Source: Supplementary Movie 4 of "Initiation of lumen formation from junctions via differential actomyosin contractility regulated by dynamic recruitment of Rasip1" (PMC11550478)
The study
The authors film living, anaesthetised zebrafish embryos while neighbouring endothelial sprouts join to form the dorsal longitudinal anastomotic vessel (DLAV). They ask how junctional proteins and the apical (future lumen-facing) membrane come to occupy separate compartments, and what Rasip1, a vascular regulator of Rho GTPases, does in this.

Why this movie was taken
It shows a rasip1 null mutant (rasip1 ubs28) from 32 hours post-fertilization; wild-type embryos were filmed separately for comparison. Green is Cdh5-Venus, reporting the endothelial adherens junction protein Cdh5 (VE-cadherin). Magenta is GFP-Podxl1, reporting the apical surface glycoprotein Podocalyxin; overlap looks white. Single panel, confocal. The printed clock runs from 00:00 to 90:00, read as minutes:seconds. The file has about 16 distinct images, so roughly 6 min apart if evenly spaced (inferred). No scale bar is visible in the frames supplied.

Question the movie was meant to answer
In embryos without Rasip1, where are the junctional and apical markers relative to each other, and does their arrangement change or stay the same over time?

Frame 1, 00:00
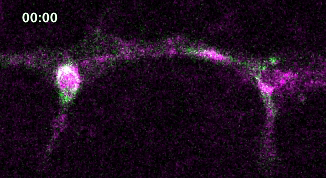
Two intersegmental sprouts have climbed between the somites, and their tip cells have spread along the dorsal side of the embryo toward their neighbours, where they are building the DLAV. The thin arch of endothelium between the two stalks suggests that they are already linked, or nearly so. In wild-type embryos, tip cells that meet first assemble a patch of Cdh5 adhesion, which opens into a junctional ring around apical membrane [PMC8380458]. Cdh5 is cleared from the middle and Podocalyxin gathers there, leaving an apical pocket sealed by junction. Such pockets later join into a continuous lumen. Rasip1, a regulator of Rho GTPase signalling, is missing here, so the movie tests whether this sorting can be made and kept without it.

The mutant cells have already built a ring. At the top of the left-hand stalk, Cdh5 outlines a closed oval, thickest on its dorsal side, around a pocket packed with Podxl1. The pocket is poorly cleared, however: a mesh of Cdh5 crosses it, and the signal dips only about 15% from rim to centre, against roughly 25–40% in a comparable wild-type ring of this study. In the right-hand branch and beyond the crest of the arch, compact Podxl1 patches also carry Cdh5. Membranes stacked in depth or GFP–Venus bleed-through could add to the overlap, so one frame cannot prove mixing within a single membrane.

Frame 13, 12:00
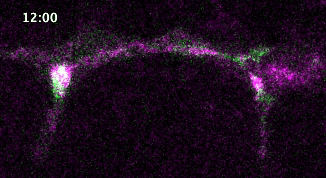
The mutant cells fail to keep their junctional ring open: at the top of the left-hand stalk the oval closes in, and the Cdh5-poor middle of the pocket is gone. A narrow slit still shows ventrally at 06:00, but by 12:00 Cdh5 is as strong in the middle as at the rim, or stronger. The contact loses about a quarter of its area while its total Cdh5 falls by about 15%, so the rim has probably been drawn inward over the pocket rather than large amounts of new Cdh5 arriving. Podxl1 falls by about a quarter too, as if the apical pocket shrinks with its ring. In rasip1 mutants studied elsewhere, about a third of anastomotic rings collapse and about half hold Cdh5 inside the ring [PMC8380458]; this contact shows features of both. A ring turning edge-on could look similar.

At the right-hand branch, the dorsal Cdh5 spot lengthens into a short, irregular band. Below it, Podxl1 resolves into a compact patch in the stalk, with Cdh5 running along it, and a diffuse patch beside it with little Cdh5. Losing Rasip1 therefore does not abolish local separation of the two proteins. Along the arch, the bright Podxl1 patch becomes fainter and more drawn out, with no sign of an opening lumen.

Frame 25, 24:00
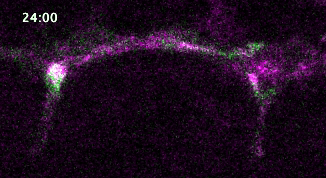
The collapsed contact at the top of the left-hand stalk keeps shrinking, and its apical membrane withdraws toward the dorsal end. Podxl1 stays strong dorsally but fades through the middle and ventral parts, leaving Cdh5 as a ventral cap that reaches up one flank. The dorsal edge widens briefly at 18:00, yet the Podxl1-rich area has fallen by nearly 40% since the start. No ring reopens, and the two proteins still overlap through most of the centre. The cells can therefore bias the two proteins toward opposite ends of a contact, but this is polarisation of a shrinking patch, not a junction enclosing a cleared pocket. Podxl1 clearly reached this site before the movie began, so keeping the pocket open and clear seems to be the weak step.

At the right-hand branch, the compact Podxl1 patch shortens along a strip of Cdh5, so it is mixed, while the diffuse patch above it stays mostly separate from the dorsal Cdh5 band. A short Cdh5 arm extends from the ventral end of the strip. Between the crest of the arch and the left-hand contact, Podxl1 draws out into a nearly continuous strand, without a visible open lumen.

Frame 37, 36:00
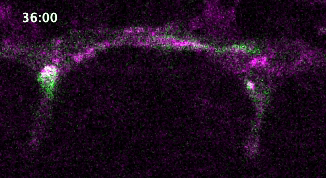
The mutant contact at the top of the left-hand stalk loses apical protein faster than junctional protein. Its Podxl1 falls by about a quarter over these 12 minutes, while Cdh5 hardly changes. The Podxl1-rich region shrinks to a dorsal cap that still overlaps strongly with Cdh5, and the Cdh5-only cap now takes up more of the contact and continues up the outer flank. The contact itself barely changes length, so the ventral junction appears longer mainly because Podxl1 has left it. The apical membrane is probably being taken back into the cells or moved away; a tilting contact could add to the effect.

At the right-hand branch, the diffuse Podxl1 signal condenses into a brighter patch just below the dorsal Cdh5, which stretches from a spot into a band along the arch. The mixed stalk patch shrinks to a dot where both proteins coincide, so a second apical patch is contracting onto its junctional protein. Just ventral to it, Cdh5 spreads across a small triangular widening of the stalk. Podxl1 also persists in patches along the arch, partly bordered by Cdh5, without a visible lumen.

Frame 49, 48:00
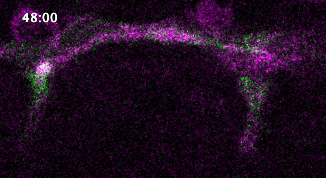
The mutant cells fail to turn a brief opening in the left-hand junction into a new pocket. At 42:00 a small Cdh5-poor hole appears in the ventral part of the contact; by 48:00 the Cdh5 there has dimmed and loosened into two uneven flanks with weak Podxl1 between them. This suggests a junctional loop, but it never fills with Podxl1 as the pocket at 00:00 did, and two junction edges in projection would look alike. The contact does not lengthen, and its Cdh5 drops by about a quarter. The brightest Podxl1 still sits in the dorsal cap and still overlaps Cdh5.

Along the arch, separate Podxl1 patches give way to a more continuous strand reaching the left-hand contact. Apical membrane is probably spreading or being delivered between them, but no open lumen is visible.

At the right-hand branch, the mixed dot loses most of its Podxl1 by 42:00 while Cdh5 lingers there, and by 48:00 only scattered Cdh5 is left. A second apical patch has thus dwindled, probably internalised, though a shift in focus is possible. The top of the stalk begins to widen into a funnel edged by Cdh5. Podxl1 below the dorsal Cdh5 spreads out and partly regathers against a more ragged junction.

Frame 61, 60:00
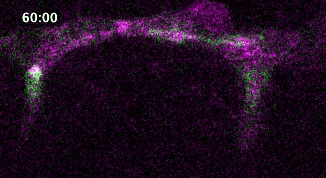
The right-hand stalk, a thin thread for the first half hour, becomes a broad column about twice as wide. At 54:00 Cdh5 runs across the top of its funnel, apart from the Podxl1 above; by 60:00 the column has joined the branch, with Cdh5 strongest along its two flanks and Podxl1 mingled between them. The cells there are probably spreading or rearranging around a wider contact, though a stalk turning its flat side into view would also broaden. At the branch, Podxl1 now partly overlaps the dorsal Cdh5 band, so sorting there is weakening.

The endothelium does not hold its more continuous apical strand along the arch. At 54:00 Podxl1 has pulled back into separate pieces, and at 60:00 a compact spot marks the crest, with a short segment and a fainter strand toward the left-hand stalk. On the other side of the crest, Cdh5 strengthens along the Podxl1 strand and overlaps much of it. Apical patches seem to meet and part without fusing stably, although focus could also break up the strand.

At the left-hand contact, Cdh5 fills the suggested loop and then fades into a mixed column. The Podxl1 cap shrinks further but stays mixed with Cdh5. No open lumen is visible.

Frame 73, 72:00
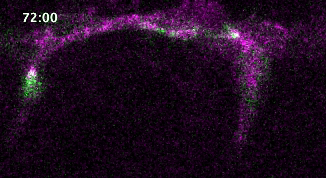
The mutant cells are concentrating both proteins into a new mixed spot at the right-hand branch instead of sorting them. By 66:00 the dorsal Cdh5 band there has given way to a compact spot where Cdh5 and Podxl1 overlap strongly. At 72:00 the spot persists, with some Cdh5 alone on its dorsal side, while Podxl1 stands largely apart just ventral to it and brightens in the upper stalk. The contact has probably contracted, trapping apical protein within the junction, although a band turning end-on could look similar. The stalk stays broad, with Cdh5 spread thinly through it rather than confined to its edges.

The left-hand contact goes on losing apical membrane. Its Podxl1 falls by about another quarter, to less than a quarter of the starting level, and the dorsal cap narrows with Podxl1 at its tip and a mixed core. Cdh5 spreads into a broader ventral patch, but its total does not recover lastingly.

Podxl1 regains a nearly continuous strand from the crest toward the left-hand stalk, so the break at 60:00 was reversible. Beyond the crest, Cdh5 still overlaps and borders Podxl1 in pieces. Apical membrane can thus extend without Rasip1, but no open lumen is visible.

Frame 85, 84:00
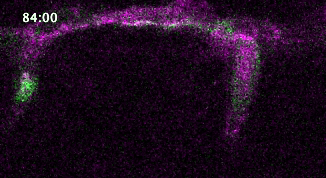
The mutant cells disperse the mixed spot at the right-hand branch but build a new mixed stretch along the arch. The spot dims by 78:00 and is a diffuse Cdh5 patch by 84:00, so any trapping of apical protein there was temporary. Just below, Podxl1 fills the top of the broad stalk, while Cdh5 moves from a diffuse spread toward an outline, clearest along the outer flank. This is the clearest local separation in that stalk so far, although the column could be turning or coming into focus, and Cdh5 still mingles with Podxl1 farther ventrally.

Beyond the crest, the broken Cdh5 pieces become a thin, nearly continuous line along the arch's ventral edge. Podxl1 overlaps much of it, so the junction has probably elongated without excluding apical protein. Some of the diffuse signal dorsal to it may come from a rounded cell just outside the vessel.

At the left-hand contact, the mixed cap fades and Cdh5 gathers into a compact patch containing weak Podxl1. The apical protein there is apparently being lost or moved, rather than cleared of Cdh5. As the arch rises dorsally away from the contact, the faint Podxl1 bridge between them thins, leaving the remnant almost cut off from the arch's apical strand. No open lumen is evident.

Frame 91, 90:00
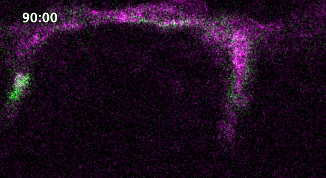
The mutant endothelium ends the movie still remodelling, with its left-hand apical pocket reduced to a small remnant. There, Podxl1 gathers in the dorsal half and overlaps Cdh5 more strongly than at 84:00, while Cdh5 stands alone at a narrowed ventral tip and along the arch-facing flank. The total Podxl1 does not recover, so this is rearrangement of what remains, about a fifth of the starting signal; Cdh5 keeps about two fifths. Podxl1 along the arch and in the right-hand stalk does not show this steep fall, so bleaching alone cannot explain it, although the contact could also have moved in depth.

In the right-hand stalk, the broad Podxl1 column narrows into a brighter strand with weak Cdh5 along both flanks. This resembles apical membrane between two junctions, but the two proteins still mingle farther ventrally, and the Cdh5 patch at the branch becomes more diffuse and mixed. Along the arch, the thin Cdh5 line blurs and breaks up beyond the crest, still overlapping Podxl1.

Over 90 minutes, then, cells without Rasip1 can form a ring and deliver Podxl1, but the ring collapses, its pocket dwindles and mixing keeps returning, with no open lumen evident. This fits a role for Rasip1 in clearing Cdh5 from the apical pocket and in keeping the pocket open.

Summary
Where endothelial sprouts meet to build the DLAV, Cdh5 holds the cells together and Podxl1 marks the membrane that will face the lumen. In wild-type embryos, known from other work, a Cdh5 patch opens into a ring around an apical pocket, and such pockets later join [PMC8380458]. Here, without Rasip1, the left-hand contact starts as a Cdh5 ring around a Podxl1-filled but poorly cleared pocket. The ring closes in and its middle fills with Cdh5 by 12:00. Podxl1 then retreats to a shrinking, mixed dorsal cap; by 90:00 the contact keeps about a fifth of its Podxl1 and two fifths of its Cdh5 and area. A small opening at 42:00–48:00 does not last. In the right-hand branch, a second mixed apical patch dwindles and is gone by 48:00, and a mixed spot appears at 66:00–72:00 and disperses. The stalk there doubles in width by about 60:00 and gains a Podxl1 strand by 90:00. Podxl1 along the arch repeatedly joins and breaks. No open lumen is evident.

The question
Largely answered for this embryo. Without Rasip1, Cdh5 and Podxl1 are incompletely separated, and the arrangement changes for the worse at the left-hand contact: a ring with a partly distinct pocket at 00:00 becomes a small patch in which Cdh5 predominates. In the wild-type movie of this study, a comparable ring keeps a Cdh5-poor centre from about 15 to 80 minutes. Local separation in the right-hand stalk at 84:00–90:00 shows that the defect is unstable sorting and pocket loss, not total mixing or failure to deliver Podxl1. This fits published rasip1 mutants, in which rings collapse or keep Cdh5 inside [PMC8380458]. It does not show the mechanism: depth projection, rotation or GFP–Venus bleed-through could add overlap, and one mutant embryo is shown.

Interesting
1. The left-hand contact loses Podxl1 proportionally more than Cdh5 (about 80% versus 60%) while Podxl1 elsewhere does not fall as steeply. Without Rasip1, apical membrane may be taken back once its ring collapses. High confidence in the local decline, low in the cause, since rotation or depth could contribute. Volumetric imaging with photoconvertible Podxl1 would separate removal from movement.

2. The arch rises away from the left-hand contact, and the Podxl1 bridge between them thins (72:00–90:00). Dwindling pockets may be left behind before their apical membranes can join the vessel. Moderate confidence in the separation, low in the mechanism. Single-cell membrane labels would show which cells move.

3. The right-hand stalk broadens from 48:00 to 60:00 with Cdh5 spread through it, then gains a Podxl1 strand with weak Cdh5 on both flanks (84:00–90:00). Sorting there may be delayed, or may depend less on Rasip1 than at a new contact. Moderate confidence in the widening, low in the cause, as the stalk may have turned. Longer filming with a blood-plasma dye, with and without blood flow, would show whether a lumen opens and whether pressure drives it.

